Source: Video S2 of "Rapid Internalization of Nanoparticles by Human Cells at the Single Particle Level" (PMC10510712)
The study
The authors expose living human embryonic kidney (HEK) cells to fluorescent carboxylated polystyrene nanoparticles of 40, 100 or 200 nm and follow single particles at the outer cell membrane, recording how long each stays there and what happens to it next.

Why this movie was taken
It is one of three example videos for the live confocal time-lapse experiments. Red is CellMask Orange, a dye that stains the outer cell membrane and can also label membrane taken inside the cell; cyan is yellow-green nanoparticles; overlap of the two looks white. Particles are in serum-containing medium and stay in the dish during imaging. In the paper's figures, white arrows mark the particle of interest. One panel, 9 frames, about 15 s apart; the printed clock runs from 0.00 to 120.88 s. Scale bar 5 µm. The paper's roughly 15 s experiments imaged three focal planes (about 0.9 µm in total); how they are displayed here is not stated. The particle size is not stated, and HEK cells are inferred from the text.

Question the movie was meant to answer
Where is the arrowed particle relative to the outer cell membrane over time, and does that change?

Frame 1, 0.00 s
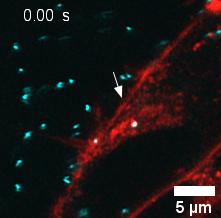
The outer membrane of a living cell, probably HEK, forms the boundary here between serum-containing medium and cytoplasm. CellMask marks this membrane as a continuous oblique band, with thin protrusions, probably filopodia, reaching into the medium. In serum, proteins normally coat carboxylated polystyrene, and this coat influences how well a particle sticks to the surface. A particle that touches the membrane may detach, linger or be enclosed in an endocytic vesicle, which in other cells often takes tens of seconds to minutes. The movie tests which of these happens to one particle over two minutes.

At the start, many particles are still free outside the cell. Several appear smeared or doubled, as expected if they move during scanning or between focal planes. The broad, grainy CellMask signal behind the edge could be membrane seen at a slant, internalised membrane, or both; the brighter puncta are probably endosomes. Two particles already overlap CellMask: one near the base of a protrusion, the other in a bright patch about 2–3 µm behind the edge. The second may be in an endosome, but overlap alone cannot exclude surface attachment above or below it. No distinct particle sits at the arrow tip, beside the membrane. The nearest free pair lies roughly 2.5 µm away, so the arrow's target, perhaps a later arrival, is not yet clear.

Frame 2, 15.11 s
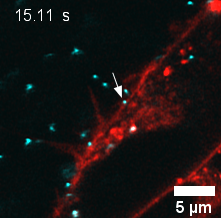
A particle has now reached the cell's outer membrane: a compact spot sits at the arrow tip, on the outer margin of the CellMask band, where there was none at 0 s. This is the arrowed particle's first appearance. Its round shape, unlike the smeared free particles, suggests that contact has slowed it, but one frame cannot separate binding from a brief touch. What makes the contact is not reported here: in other work, serum proteins on a particle can either be recognised by cell receptors or mask binding groups (PMC9011393). A neighbour lies about 1.4 µm away, just outside the membrane. A free particle of this size can diffuse many micrometres in 15 s, so neither can be traced to the earlier pair.

The particle behind the edge stays with its CellMask-bright patch as both shift about 0.5 µm, which strengthens the case for an endosome. Nearby puncta rearrange, as trafficking endosomes would. One protrusion now shows several micrometres of length; it may have extended or swung into focus.

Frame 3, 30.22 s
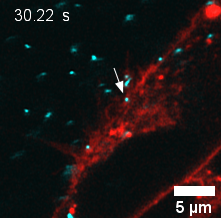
The arrowed particle is probably now held by the cell surface. It remains a compact spot about 0.4 µm from its 15 s position, while the free particles in the medium have all rearranged. A freely diffusing particle would be unlikely to stay so close, although replacement by another cannot be fully excluded. A second particle farther along the edge also persists. The two shift in different directions, so stage drift alone does not explain their motion; local membrane movement or sliding of attached particles could.

Around the arrowed particle, CellMask now spreads outward as a ragged fringe, placing the particle within the membrane signal rather than on its margin. The membrane has probably ruffled outward or a different part of a sloping surface is in focus, so this does not show uptake. The neighbouring particle signals are elongated and displaced, suggesting looser attachment or free movement.

Behind the edge, the presumed endosomal particle is dimmer and offset from its CellMask-bright patch, making shared containment less certain.

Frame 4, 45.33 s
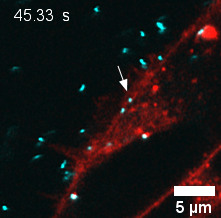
The cell surface still holds the arrowed particle, most likely. It remains compact, about 0.45 µm from its 30 s position, while the free particles have rearranged again. It shifted toward the cell interior and now overlaps the outer part of the CellMask band. This could be early wrapping, but a small slide or a membrane fold moving over it would look the same. A second particle now overlaps the band about 1.6 µm away, probably a new arrival. The particle followed along the edge since the start moved less than 0.3 µm, so contact can last tens of seconds here. In the other direction, a particle just outside the membrane moved only about 0.2 µm, but it has been seen there for two frames only.

Behind the edge, the presumed endosomal particle and its CellMask-bright patch probably travelled about 2 µm together and overlap strongly again. If these are the same objects, that weakens the doubt raised at 30 s and suggests motor-driven transport along microtubules, whereas the arrowed particle shows no such run.

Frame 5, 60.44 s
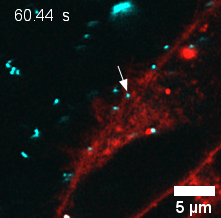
The cell still holds the arrowed particle at its surface, probably on the outer side. The particle moved about 0.6 µm outward, undoing the inward shift at 45 s, and now sits in the outer part of the CellMask signal. This weakens the early wrapping reading; a tethered particle riding a moving membrane fold fits better. Its neighbour probably shifted outward too, by about 0.9 µm, and the ragged fringe beside it is more evident, while another particle farther down the edge hardly moved. This favours local membrane motion over stage drift.

Inside, a CellMask-rich body about 2 µm wide, perhaps a large endosome or macropinosome, travelled about 3.6 µm, with a particle still at its rim but on a different side. That rate, about 0.24 µm/s, is compatible with motor transport. The presumed endosomal pair now lies side by side; motion between channel scans could separate them, so shared containment remains unproven.

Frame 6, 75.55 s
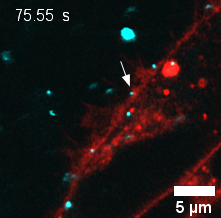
The cell still holds the arrowed particle outside, with no sign of uptake after about 60 s of contact. The particle is still compact, about 0.5 µm from its 60 s position, and now sits on the outer margin of a better-defined CellMask band, about 0.4 µm outside its brightest line. Another particle about 4 µm along the edge moved less than 0.1 µm, so stage drift cannot explain the shift; a tether following local membrane movement could. Farther down, the thin fringe reaches outward as a sheet, perhaps a lamellipodium or ruffle coming into focus.

Inside, the large CellMask-rich body travelled about 2.9 µm toward the outer membrane (about 0.2 µm/s), and its particle now overlaps it just inside the rim. Their shared travel supports attachment or containment. A particle now lies behind the band beside a small CellMask-bright body, about 2.5 µm from the arrowed particle. It is more probably the particle that was beside the fringe, moved inward by about 1.7 µm: that one has left its place and the two are closer in brightness. The presumed endosomal pair is also gone from its place, but would have had to travel about 3.6 µm and dim.

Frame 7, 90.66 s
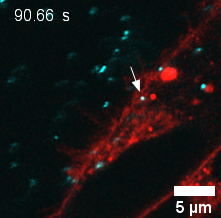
The arrowed particle has crossed the CellMask band: it moved inward by about 1.4 µm, its largest step so far, and now lies about 0.7 µm inside the band's brightest line, having been about 0.4 µm outside it at 75 s. It still overlaps the inner side of the band. This is the strongest hint of uptake yet. The outer membrane beside it drew back by roughly 0.25–0.6 µm, and the edge particle about 4 µm away shifted inward by about 0.8 µm, while the neighbouring cell's edge moved only about 0.3 µm. Local retraction therefore explains only part of the step. The remainder could be enclosure in an endocytic vesicle, sliding beneath a fold or a change in membrane tilt; one frame cannot separate these. The particle last seen behind the band beside a small CellMask-bright body is gone from its place, so it could also have replaced the arrowed one by moving about 2.5 µm; their brightness is too similar to tell.

Inside, a compact CellMask-bright body, probably an endosome, moved about 1.7 µm to lie about 1.3 µm from the arrowed particle, without touching it. The large body has slowed to about 0.04 µm/s and no longer shows a particle inside its rim, which weakens the containment reading unless that particle left focus.

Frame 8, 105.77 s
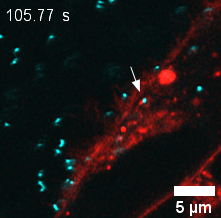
The cell has probably taken the arrowed particle inside. Rather than rebounding outward as it did at 60 s, the particle moved about 0.4 µm deeper, while the membrane beside it swung back outward by about 0.25–0.4 µm and the edge particle 4 µm away moved outward by about 0.4 µm. The particle now lies about 1.3 µm behind the brightest line of the CellMask band, clear of it, so membrane retraction does not explain its place. Staying inside does not settle whether it was exchanged for another particle before 90 s. A compact particle has now appeared just outside the membrane, about 0.9 µm from where the arrowed one sat at 75 s, so the original could be that one. An elongated CellMask-bright structure now touches the inner particle, perhaps an endocytic vesicle or tubule, or an endosome meeting it. The offset of about 0.4 µm could be motion between channel scans, and a fold above or below remains possible.

The compact endosome has left its place. A similar body about 5.4 µm farther down suggests a run of 0.35 µm/s; the structure at the particle is much dimmer and thinner, so it is probably not that endosome. Deeper in, another particle no longer has its CellMask-bright partner beside it; the two may have separated, or the partner left focus.

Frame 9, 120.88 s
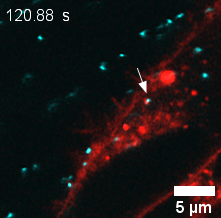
The cell now probably carries the arrowed particle in a CellMask-bright vesicle, the strongest evidence of uptake so far. The particle moved another 0.45 µm, partly along the edge, but is no deeper relative to the membrane: it still lies about 1.3 µm behind the band, which has itself drawn inward again by about 0.3–0.6 µm. The adjoining CellMask structure shifted the same way by about 0.6 µm and is now compact, brighter and partly overlaps the particle. This shared movement makes a chance meeting less likely and fits membrane internalised with the particle, although fusion with an existing endosome would look similar. The compact endosome farther down moved only about 0.4 µm, so it is probably a separate compartment.

The large body barely moved, so general cell drift does not explain the step. The edge particle about 4 µm away is no longer distinct, so it may have detached or left focus; the compact particle that lay just outside the membrane is gone too, with only a faint streak nearby, as expected of a passing particle.

Taken together, the particle probably stayed at the surface from 15 to 75 s, moved inward by 90 s and remained inside. Gaps of 15 s and limited depth information leave replacement or a deep membrane fold possible.

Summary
The cell's outer membrane probably captures a particle from the medium, holds it, then takes it inside with labelled membrane. Free particles rearrange between frames, whereas the arrowed one, absent at 0 s, appears at the membrane by 15 s and stays within about a micrometre through 75 s. Binding best explains this; what binds, including any part played by a serum-protein coat, is not reported here. It shifts inward at 45 s and back at 60 s, probably riding a ruffling membrane. By 90 s it has moved about 1.4 µm inward and crossed the CellMask band, from about 0.4 µm outside its brightest line to about 0.7 µm inside; local edge retraction accounts for only part of that. At 106 s it lies about 1.3 µm behind the band although the membrane has swung back outward, and at 121 s it is at the same depth, where a compact CellMask-bright structure partly overlaps it. That fits an endocytic vesicle or an endosome. Elsewhere, some particles persist at the edge, and CellMask-rich bodies move inside at speeds compatible with motor transport. No frame resolves wrapping or membrane scission, and the route of entry remains unknown.

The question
The arrowed particle's position probably changes from the outer membrane to the cell interior. It lies on or within the membrane signal from 15 to 75 s, giving an observed stay of about 60 s. It overlaps the band's inner side at 90 s and lies clear behind it at 106 and 121 s. The study counts a particle as internalised once its peak is at least 240 nm from the membrane peak; measured inward here, that is passed by 90 s, so the change falls between 75 and 90 s. The movie answers this partly: the lateral change is clear, but internalisation is inferred. The 60 s frame shows that inward shifts can reverse, while the last three show one that persists even when the membrane moves outward. Uncertain depth leaves a membrane fold or attachment above or below possible. Gaps of 15 s allow replacement between 75 and 90 s: another particle of similar brightness lay about 2.5 µm away just before the step, and one appeared outside the membrane near the old site at 106 s.

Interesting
1. The arrowed particle gains a distinct CellMask-bright partner only after moving inward (106–121 s), and the partner brightens and moves with it. It may have met a pre-existing endosome, or its own vesicle may only then have become distinguishable from the band. Confidence is low to moderate. Faster volumetric imaging with Rab5 and an extracellular quencher could separate these.

2. The inward step follows ruffle-like membrane activity at 30–60 s and coincides with local edge retraction. Actin may help carry bound particles inward, or the membrane may simply tilt. Confidence is low, from one event. Imaging actin and testing acute latrunculin, with EIPA for macropinocytosis, would help.

3. A CellMask-rich body about 2 µm wide travels roughly 9 µm between 30 and 91 s, then nearly stops close to the outer membrane. It could be a macropinosome or multivesicular endosome captured by cortical actin. Confidence is high for the travel and pause, low for identity. Rab7 or LAMP1 labelling, dextran loading and nocodazole could test this; TIRF could detect exocytosis if it lies near the coverslip.

